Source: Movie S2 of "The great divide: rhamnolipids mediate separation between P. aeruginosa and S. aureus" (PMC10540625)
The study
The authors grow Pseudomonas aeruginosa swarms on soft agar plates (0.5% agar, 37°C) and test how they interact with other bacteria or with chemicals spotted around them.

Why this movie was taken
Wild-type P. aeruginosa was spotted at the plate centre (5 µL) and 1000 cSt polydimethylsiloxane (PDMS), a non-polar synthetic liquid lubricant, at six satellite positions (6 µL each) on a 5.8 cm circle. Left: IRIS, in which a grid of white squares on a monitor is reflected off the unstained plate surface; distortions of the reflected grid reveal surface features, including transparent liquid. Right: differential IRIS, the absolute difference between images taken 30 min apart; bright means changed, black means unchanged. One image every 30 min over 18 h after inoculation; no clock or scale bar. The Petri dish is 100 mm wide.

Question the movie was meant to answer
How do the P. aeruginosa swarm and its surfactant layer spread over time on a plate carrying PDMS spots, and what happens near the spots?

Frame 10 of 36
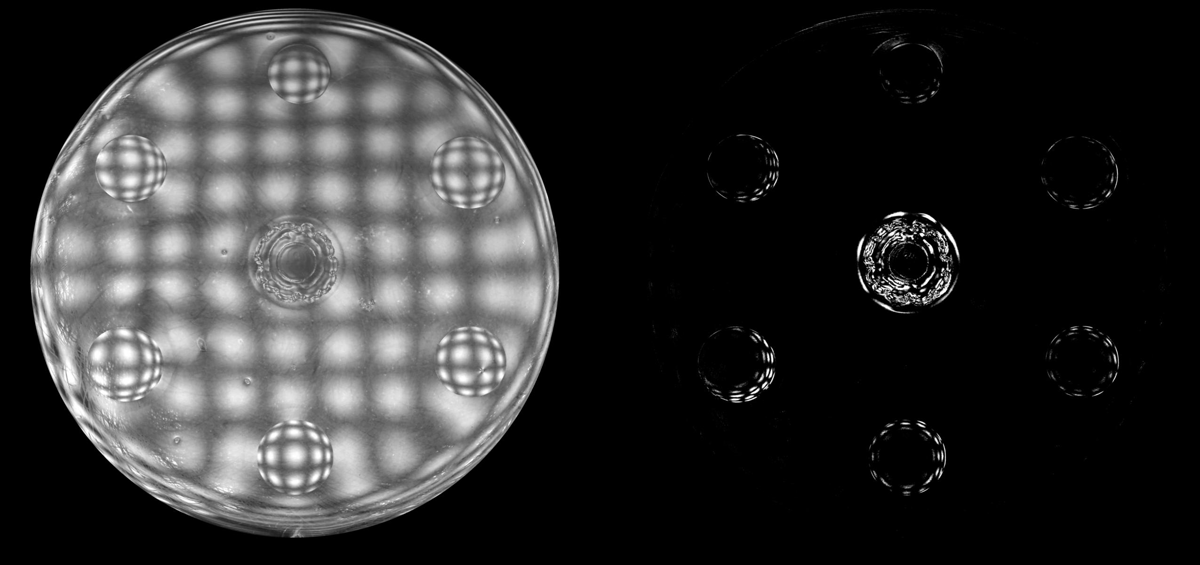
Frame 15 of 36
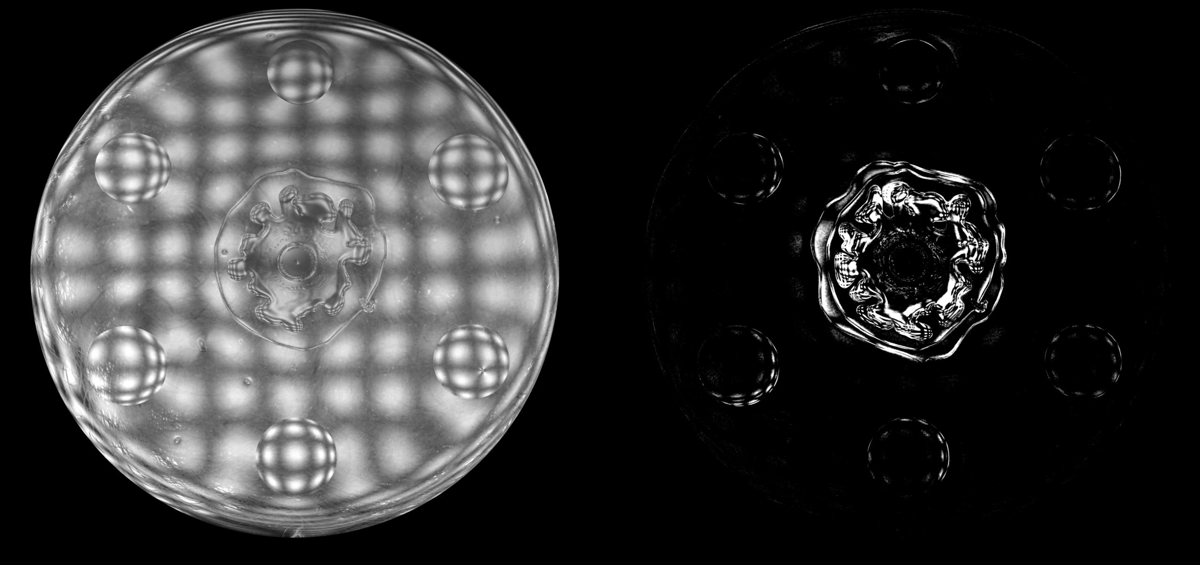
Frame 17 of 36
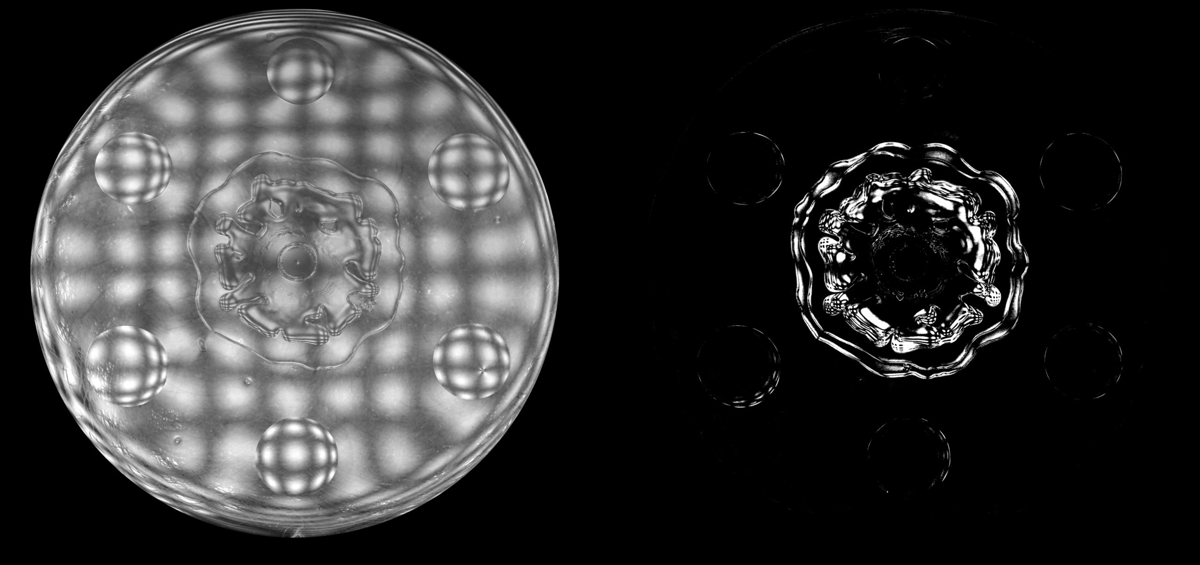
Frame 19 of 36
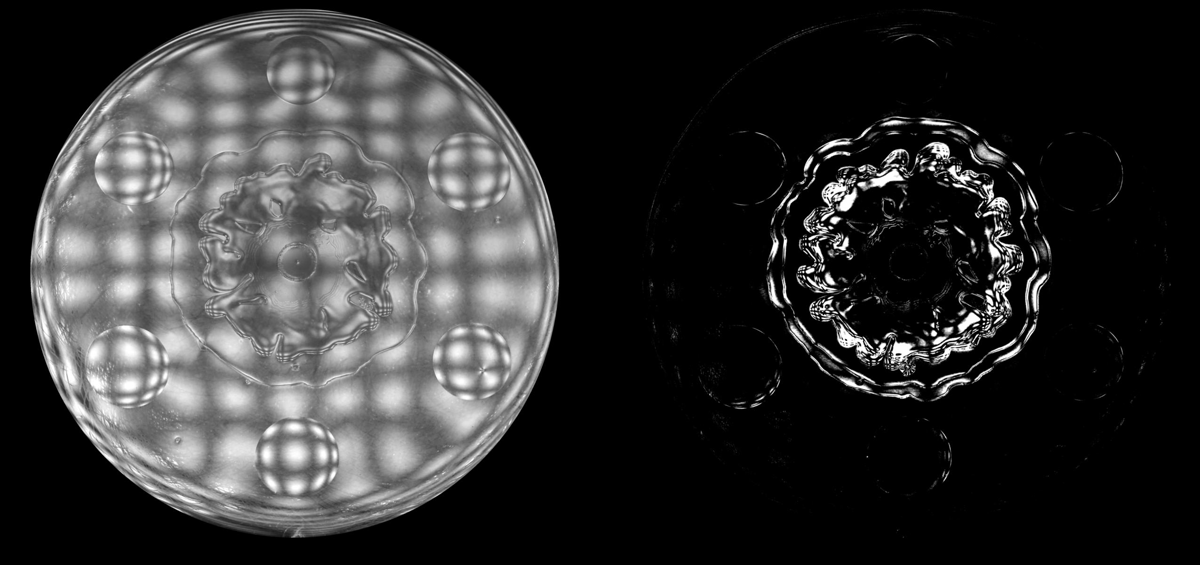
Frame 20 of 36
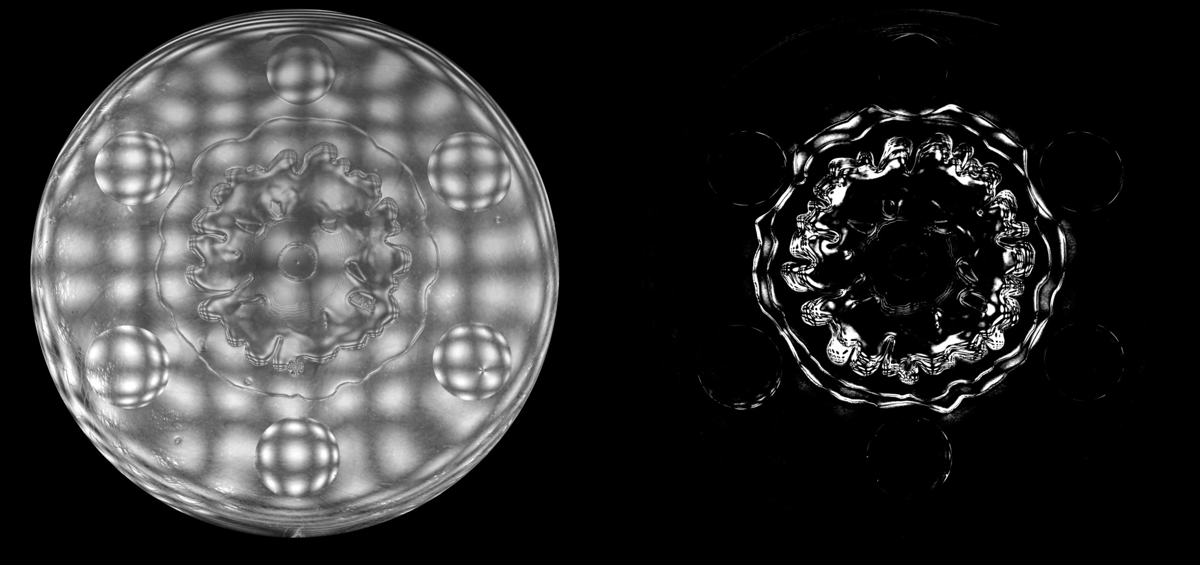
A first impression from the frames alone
The surfactant film brakes at an almost invisible halo around the oil, before it touches the visible drop. Seen: a faint ring runs about 2 mm beyond each oil edge before the swarm arrives. All six parts of the film rim slow at about that distance (frames 20-22), while the gaps keep moving. Known: surface-tension differences drive surfactant films, and silicone oil has low surface tension. Inferred: a thin oil skin removes the local gradient, so an inert liquid steers the swarm without contact or a biological signal. A ridge of deformed gel is a competing explanation.

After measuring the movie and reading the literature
Swarm film slows inside oil's growing halo
Around all 6 silicone-oil drops on one soft-agar plate a faint halo grows outward, and the edge of the approaching bacterial surfactant film slows near the halo's outer line or just inside it, though whether the halo causes the slowing is untested.

What cannot be settled comes first. Nothing here shows what the halo is made of, and the one causal test available was null: the place where the film slows did not follow halo radius (rho 0.14, p=0.63, 15 sectors). Both ranges were narrow.

A Pseudomonas swarm pushes a transparent surfactant film ahead of its tendrils. Six silicone-oil drops stand in its way. The first reader claimed that the film brakes at a faint ring around the oil.

The ring is real. Kymographs centred on each drop show it at 6 of 6 drops. It is not fixed at 2 mm: its median radius grows from 41-46 px to 54-58 px between frames 7 and 17, while the oil edge moves only from 31-38 to 35-43 px. Drift is negligible.

The slowing is real too, but its place is less exact than claimed. The film edge advances at about 12 px per frame until some 20 px from the visible oil, then at 7.0, 3.5 and 2.5 px per frame as it closes to 14-20, 10-14 and 6-10 px (27 of 30 sectors). That zone is about as wide as the halo. Yet the bends sit a median 4.5 px inside the halo line, two of the 18 near-axis tracks pass it at full speed, and the film creeps on nearly to the oil. 'Slows inside the halo zone' is safe; 'brakes at the ring' is not.

The other movies help only in part. Delta-rhlAB drops are also convex, lack a detached halo, and the film bulges toward them, so a bump alone does not explain the concave gap. My speed comparison with them failed, however. S. aureus has an expanding halo of its own, but its film edge could not be tracked well. Only one PDMS plate exists.

A spreading oil skin is a fair guess and fits the paper's stronger repulsion by thinner PDMS. A broadening dent or drying of the gel, or an effect of the oil itself with an incidental halo, fits nearly as well.

The source paper already reports the main biology: PDMS deflects the surfactant layer, probably physically, with the gap visible in Figs 5B and S6C. It describes expanding boundaries around S. aureus, fatty acids and lung surfactant, but none for PDMS in what I read. What is left is a modest addition: PDMS joins that list, and the film loses speed in the same zone. Drops of different age, dyed oil and a solid bump would decide the cause.

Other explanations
(1) Gel deformation or water redistribution around the oil (broadening wetting ridge, suction, drying), about 30%. For: IRIS sees slope, not chemistry; the gap widens roughly as t^0.5-0.9, as transport in gel might. Against: a ridge pinned to the contact line would move with the drop, and this line outruns it.
(2) Halo incidental: slowing set by distance from the oil itself or by compression of the gap, about 27%. For: bend at a median 11.8 px from the visible edge and unrelated to halo radius; PQS and TOB are reported to deflect without a comparable halo. Against: delta-rhlAB drops of similar shape do not give a concave gap. The speed comparison with delta-rhlAB failed: 20-30 px bin 3.8 px/frame because tracks stuck after the rim merged, 10 of 30 sectors rejected. Three tracks that did cross the test radius in a check came in at about 13-14.5 px/frame, so the control is visual plus 3 tracks, not a full measurement.
(3) Active sensing by cells at the first bend: under 5%; tendrils lie well behind the rim, but the paper does not exclude sensing.
(4) Drift or display artefact: under 3%.

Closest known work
PMC10540625 (opened; source, nearest): same deflection, same gap, and expanding boundaries around other repellents. Left as new: the expanding halo around PDMS, and rim speed falling within the halo-wide zone. PMC10327653 (opened in passages): same group, IRIS method, coupling of tendril and surfactant edges (r=0.99); no PDMS in the passages found. PMC12999746 (abstract only): silicone oil spreading on and swelling soft silicone films; no agar or bacteria. PMC4532859 (abstract only): drops on soft gels surf a ridge. Deforet 2023 (agar swelling by rhamnolipids), cited in the source, was not found in the searches and not read.

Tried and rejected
Still-image enhancement (20 DoG panels): grid hides the ring. Script failures: checks. Halo tracker of a check partly followed the drop edge; its score against gap pseudo-centres is not used, so the halo has no clean statistical null, only visible repetition at 6 of 6 drops. Several halo tracks at spots 0 and 1 sit on grid features. Rim trackers of checks hit the drop-edge bound; replaced by checks. Delta-rhlAB speed-by-distance control failed. S. aureus rim tracking mostly failed. Searches for oil films on agar found nothing direct.

